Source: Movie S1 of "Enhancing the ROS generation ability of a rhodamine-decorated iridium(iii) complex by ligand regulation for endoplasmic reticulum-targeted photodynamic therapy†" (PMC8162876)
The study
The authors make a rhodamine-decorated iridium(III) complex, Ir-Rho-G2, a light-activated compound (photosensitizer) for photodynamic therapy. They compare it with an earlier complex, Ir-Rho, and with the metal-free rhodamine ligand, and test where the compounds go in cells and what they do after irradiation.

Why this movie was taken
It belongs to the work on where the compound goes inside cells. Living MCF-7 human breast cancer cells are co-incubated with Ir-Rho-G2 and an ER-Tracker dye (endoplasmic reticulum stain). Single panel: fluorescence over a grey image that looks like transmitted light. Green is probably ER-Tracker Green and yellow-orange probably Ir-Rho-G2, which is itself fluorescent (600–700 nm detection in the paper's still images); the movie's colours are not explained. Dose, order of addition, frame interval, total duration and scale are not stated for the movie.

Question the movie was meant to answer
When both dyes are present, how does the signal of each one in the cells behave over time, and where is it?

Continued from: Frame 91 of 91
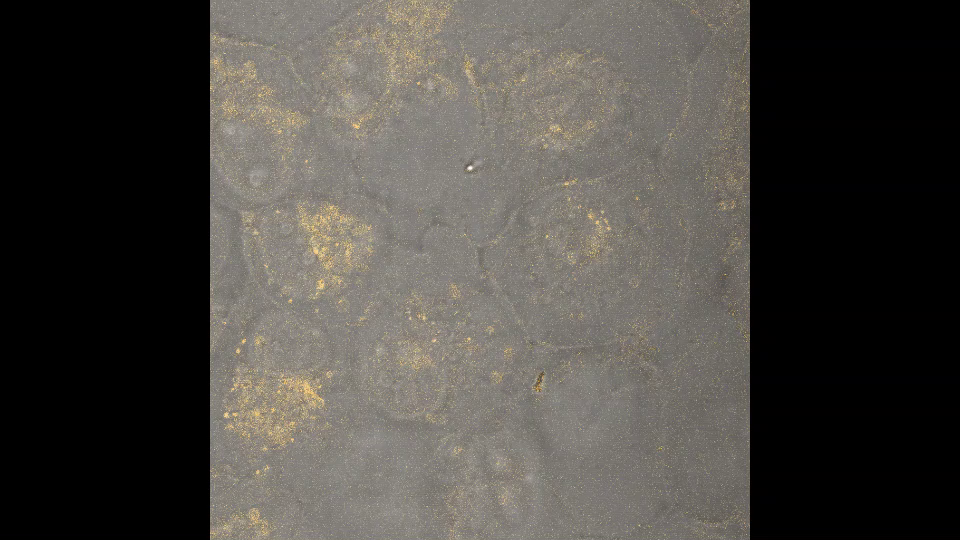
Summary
MCF-7 cells begin with a dense, ER-Tracker-labelled endoplasmic reticulum continuous with the nuclear envelope (frame 1). ER-Tracker loses a constant 6% or so per image to frame 14 while the network stays intact and no Ir-Rho-G2 signal is present, so early bleaching is likely. The probable Ir-Rho-G2 signal reaches peripheral threads at frame 17, together with a rise in the medium, fills coarse cytoplasmic clumps by frame 20, then inner cytoplasm by frame 23, presumably by membrane partitioning, perhaps helped by mitochondrial potential. From frame 20 ER-Tracker loses about half its signal per image and is nearly gone by frame 38.

From frame 23 the cells show injury. Clear, dye-free blebs appear on one lower cell, are large by frame 26, and then form on others. Some retract and re-form (frames 38–56), while others merge and keep growing (frames 56–80), probably where plasma membrane detaches from a weakened cortex. The complex becomes granular and uneven between cells, then falls broadly by frame 68, leaving dense stores in a few cells at frame 91. Nuclei largely exclude it apart from a faint haze; at least one shrinks late, and several keep nucleoli. Photosensitizer-driven damage is plausible, but the movie has no control to show it. Each image is held for about three frames, and elapsed time is unknown.

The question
Partly answered. If the colour assignment is right, ER-Tracker starts in the perinuclear ER and nuclear rims (frame 1), falls slowly, recovers by about a fifth at frame 17, then collapses as the complex accumulates. Ir-Rho-G2 appears at the cytoplasmic fringe (frame 17), rises strongly (frame 20), spreads inward (frame 23), diverges between cells (frame 56) and declines without disappearing (frames 68–91). The two signals coexist mainly in frames 17–26. Their patterns are unrelated at frames 17–20, complex outside and ER-Tracker inside, and overlap only partly from frame 23. Thus the signals do not persist together. Bleaching at the early rate cannot explain the collapse, but quenching, energy transfer, displacement, photosensitized dye loss and a settings change cannot be separated. Threads favour mitochondria as an early site, without excluding ER or endolysosomes. Focus changes and saturation in the densest clumps limit the reading.

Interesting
ER-Tracker loss speeds up about sevenfold or more, from 6% to about half per image, when Ir-Rho-G2 enters (frames 20 and 23). The complex may quench, displace or destroy the ER dye. The acceleration is clear, the cause uncertain: the first drop is deepest where the complex is dense, but the second is not. A complex-free recording at the same settings, and a fluorescence-lifetime measurement of ER-Tracker, would help.

The central cell's ER-Tracker-positive streak within its nuclear outline (frames 1 and 20) coincides with an Ir-Rho-G2 patch (frames 26–56). The complex may enter a nuclear-envelope fold, supporting ER-type membrane as one site. Confidence is moderate; z-stacks with lamin and genetically encoded ER markers would test it.

The wedge-shaped cell fills with Ir-Rho-G2 by frame 56 while several other cells dim, and it still holds a dense store at frame 91. Cells may differ in uptake, membrane potential or damage. The difference is clear, its cause uncertain; single-cell tracking in z-stacks with a potential dye and an uncoupler would help.

Blebs remain almost free of complex (frames 38 and 56), and some on the lower-right cell retract by frame 47 before new ones form. Labelled organelles probably stay behind while fluid enters, and the cortex may still work for a time. I am fairly confident of the exclusion and retraction, not of the trigger. Membrane and actin reporters, a dead-cell dye, and dark, complex-free and oxidant-scavenger controls would test sealing and phototoxicity.

